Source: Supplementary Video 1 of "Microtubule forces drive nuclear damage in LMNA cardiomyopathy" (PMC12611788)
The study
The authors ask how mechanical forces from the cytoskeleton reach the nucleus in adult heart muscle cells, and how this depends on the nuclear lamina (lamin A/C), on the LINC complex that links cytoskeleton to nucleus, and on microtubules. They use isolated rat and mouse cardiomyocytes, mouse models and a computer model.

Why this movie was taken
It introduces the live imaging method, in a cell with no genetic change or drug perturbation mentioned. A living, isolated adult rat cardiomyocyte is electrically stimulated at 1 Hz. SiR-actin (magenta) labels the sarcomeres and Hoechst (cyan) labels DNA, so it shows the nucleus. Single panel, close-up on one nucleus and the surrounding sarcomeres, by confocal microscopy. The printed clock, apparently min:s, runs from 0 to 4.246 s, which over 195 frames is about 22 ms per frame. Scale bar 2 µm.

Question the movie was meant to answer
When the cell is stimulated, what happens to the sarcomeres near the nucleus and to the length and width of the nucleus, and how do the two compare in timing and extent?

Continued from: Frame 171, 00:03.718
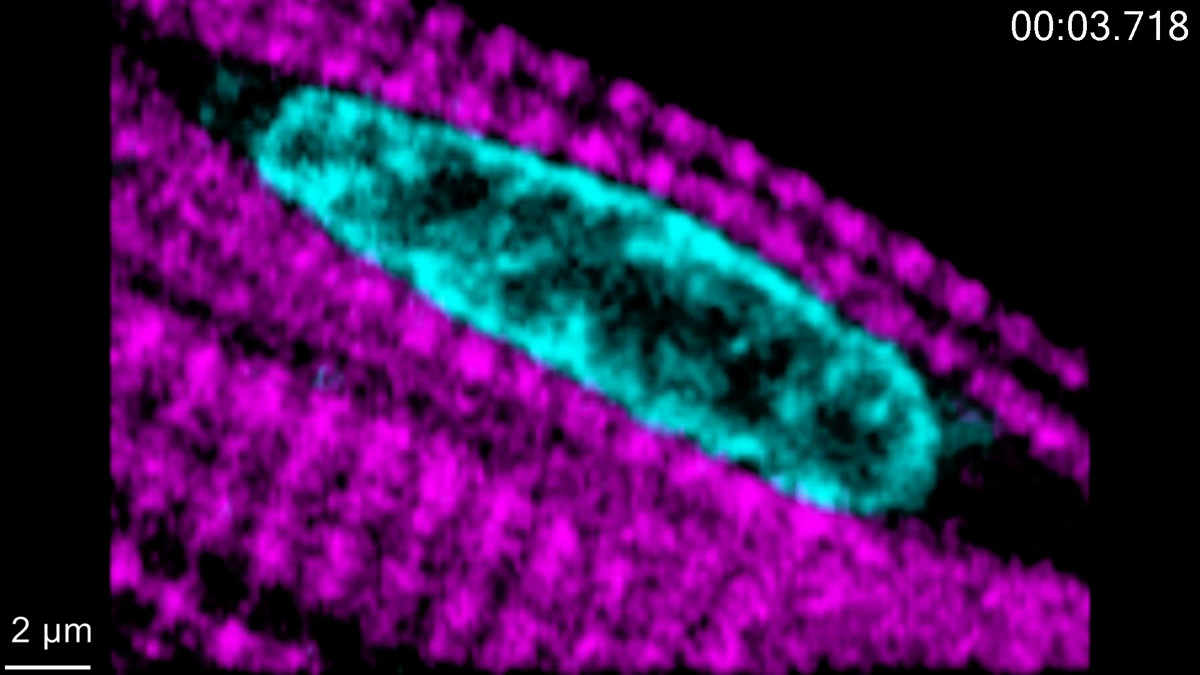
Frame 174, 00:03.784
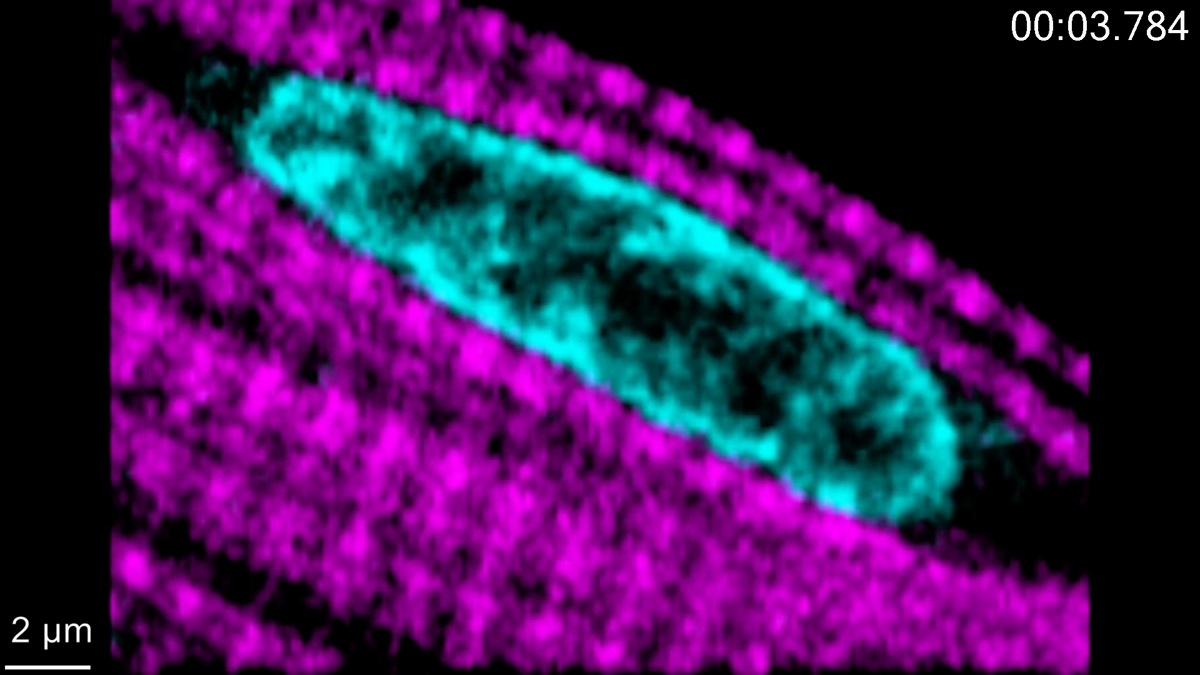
The cell finishes its fourth contraction and turns to relaxation: SERCA and the sodium-calcium exchanger are presumably lowering calcium until cross-bridges detach faster than they form. The nucleus first slides another 0.3–0.4 µm in the contraction direction by 3.740 s, with little further shortening, then nearly stalls through 3.762 s. There it is widest, about 0.12 µm or 3% above rest, and about 7% short. By 3.784 s it is re-lengthening toward 18.5 µm, while actin repeats along the outermost myofibril widen from about 1.55 to 1.65 µm, so both recover in the same frame and both remain short of rest.

The leading pole moves back about 0.8–0.9 µm against only 0.1–0.2 µm for the other, a gap that line scanning largely explains. Reversal again comes about 0.11 s after onset. The nucleus has hardly narrowed by 3.784 s, and it and the cell edge sit about 0.1–0.2 µm farther outward, so transverse recovery again starts after lengthwise recovery.

The inner-flank notch persists through the turnaround, supporting a fixed feature of the chromatin rim and not a fold made by compression.

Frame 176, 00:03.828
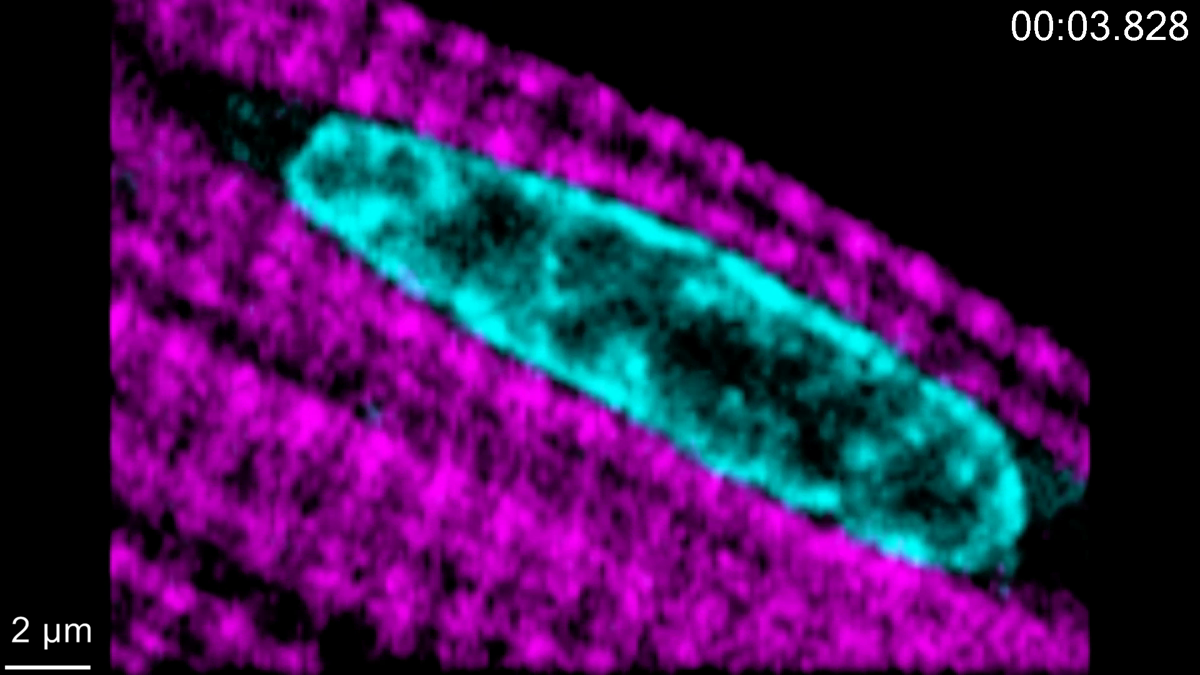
The cell enters the fast phase of its fourth relaxation: with calcium presumably falling, cross-bridges detach, and titin, probably with microtubules, restores sarcomere length. Actin repeats along the outermost myofibril widen from about 1.65 to 1.7 µm, back to rest within error. The nucleus regains roughly 0.5 µm, to about 19 µm, and narrows by nearly 0.1 µm, losing most of its widening. The length seems to return almost entirely in the first 22 ms, when the leading pole moves about 1.2 µm against 0.7 µm for the other. Line scanning exaggerates that step, and allowing for it the nucleus is still 1–2% short at 3.828 s, with about a quarter of the cell's slide also left.

Nuclear shape thus recovers in step with the sliding cell, mostly by 0.15 s after onset, with no separate slow nuclear tail visible in any of four beats. Nucleus and cell edge also shift about 0.2–0.5 µm inward, less toward the leading pole, so slight rotation probably accompanies thinning.

The chromatin strand looks clearer in the last frame, too soon for new organization. It is a stable structure whose clarity varies between frames with noise, motion and focus.

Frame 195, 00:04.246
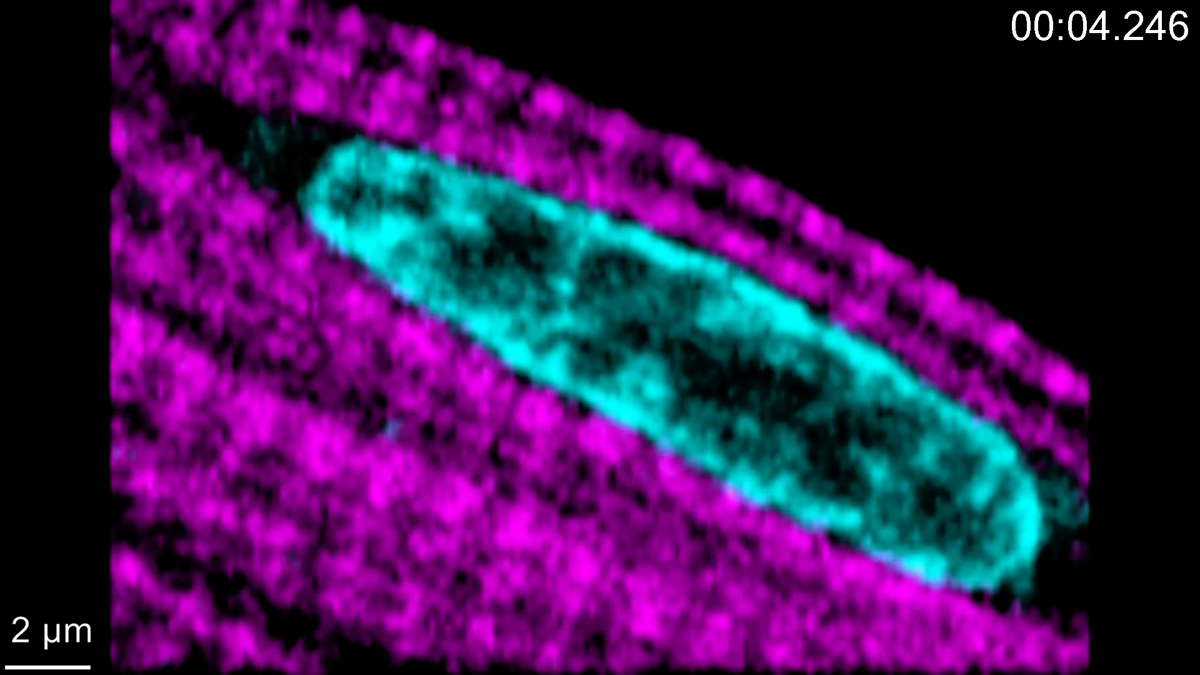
The cell completes its fourth relaxation and rests in diastole as the recording ends: the last calcium is presumably cleared and remaining cross-bridges detach. Nucleus and flanking myofibrils slide about 0.7–0.8 µm farther in the relaxation direction and 0.2–0.4 µm inward, mostly by 3.894 s and almost entirely by 3.960 s. Both poles move nearly equally and the nucleus ends about 19 by 4.3–4.4 µm, its last 1–2% of shortening probably disappearing during the first part of this slide. The inward shift is again smaller at the leading pole, fitting cell thinning with slight rotation. The chromatin strand stays visible throughout, supporting a stable structure.

Across four beats, sarcomeres shorten about 10–12% and the nucleus 6–7%, while it widens by about 4–5% in the first two beats and 2–3% in the later two. Both start and recover together within the 22 ms frame interval, so shorter lags would be hidden. This shows tight, largely elastic coupling with partial strain transfer; how lamina, LINC complex and microtubules share that load cannot be told from this unperturbed cell.

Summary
This paced adult rat cardiomyocyte shortens its sarcomeres once per stimulus, and the nucleus, wedged between myofibrils, is compressed lengthwise, widened and carried along. Presumably, released calcium lets myosin pull on actin, and calcium removal then lets titin, probably with microtubules, restore length. Twitches are clearly under way by about 0.70, 1.69, 2.68 and 3.67 s. In each, actin repeats close from about 1.7 to 1.5–1.55 µm and the nucleus shortens from about 19 to 18 µm, while it and the cell edge bulge roughly 0.5–0.8 µm outward. Compression builds over about 70–90 ms. Much of its apparent jump in the first 22 ms comes from line scanning, which shortens a nucleus moving one way and stretches it on the way back. Both structures begin recovering about 0.11 s after onset and are nearly back by 0.15 s, in step with the return slide of the cell; the last 0.5–0.8 µm of sliding takes another 0.1–0.2 s. Diastolic nuclear length at 1.408, 2.376, 3.388 and 4.246 s is nearly the same as at the start, so coupling looks largely elastic. The nuclear profile is about 0.1 µm wider after the second beat, most simply because a slightly different plane is then imaged. LINC-complex links and lamina–chromatin stiffness probably shape this response, but they were not tested here.

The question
The movie answers most of it. Sarcomeres near the nucleus shorten about 10–12%, measured on the outermost myofibril, while the nucleus shortens 6–7%, about 60–65% as much. Onset and recovery coincide within the 22 ms frame interval; shorter lags would be hidden. Compression shows best at 0.748, 1.738, 2.728 and 3.718 s, and recovery at 0.792–0.858, 1.782–1.848, 2.772–2.838 and 3.762–3.828 s. Width changes less but reproducibly: the nucleus is widest as the cell stops moving (about 0.79, 1.78, 2.78 and 3.77 s), by roughly 0.2 µm or 4–5% in the first two beats and 0.1 µm or 2–3% in the later two. Width then returns as the nucleus re-lengthens. The movie cannot show which linkage transmits strain or whether the nucleus recoils actively or is pulled open.

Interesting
First, the nucleus is still at its widest when length recovery is about to begin, with 6–7% shortening paired with up to 4–5% widening. If it thickens equally out of plane, its volume is nearly conserved. Isolated cardiomyocytes themselves widen as they shorten at near-constant volume (PMC3136939), so the nucleus may deform much like its surroundings. Confidence is high for widening and low for volume, since depth was not imaged. One pole's apparent lead in every beat is about what scan order would produce, so it is not evidence of uneven anchorage. Fast volumetric imaging, with the scan reversed or rotated, would test both.

Second, mostly between about 2.0 and 2.4 s, the view of the nucleus changes lastingly: a chromatin strand between two Hoechst-poor regions, a rim notch and faint patches beyond the trailing pole become clear. They then persist through two further beats. The cell probably rolled or settled slightly, and chromatin architecture at this scale survives repeated strain. Confidence is moderate, since one plane cannot exclude reorganization. Volumetric imaging with labelled lamin and nucleoli would help.

Third, faint Hoechst-channel patches in actin-poor cytoplasm beyond both poles travel with the nucleus. They could be mitochondrial DNA or lipofuscin, in a zone that might load the poles end-on. A companion movie of another cell in this study shows tubulin around the nucleus and beyond its poles, so microtubules are plausible there. Comovement is fairly clear; identity and role are guesses. Mitochondrial and microtubule labels, an unstained control and microtubule depolymerization would separate these.

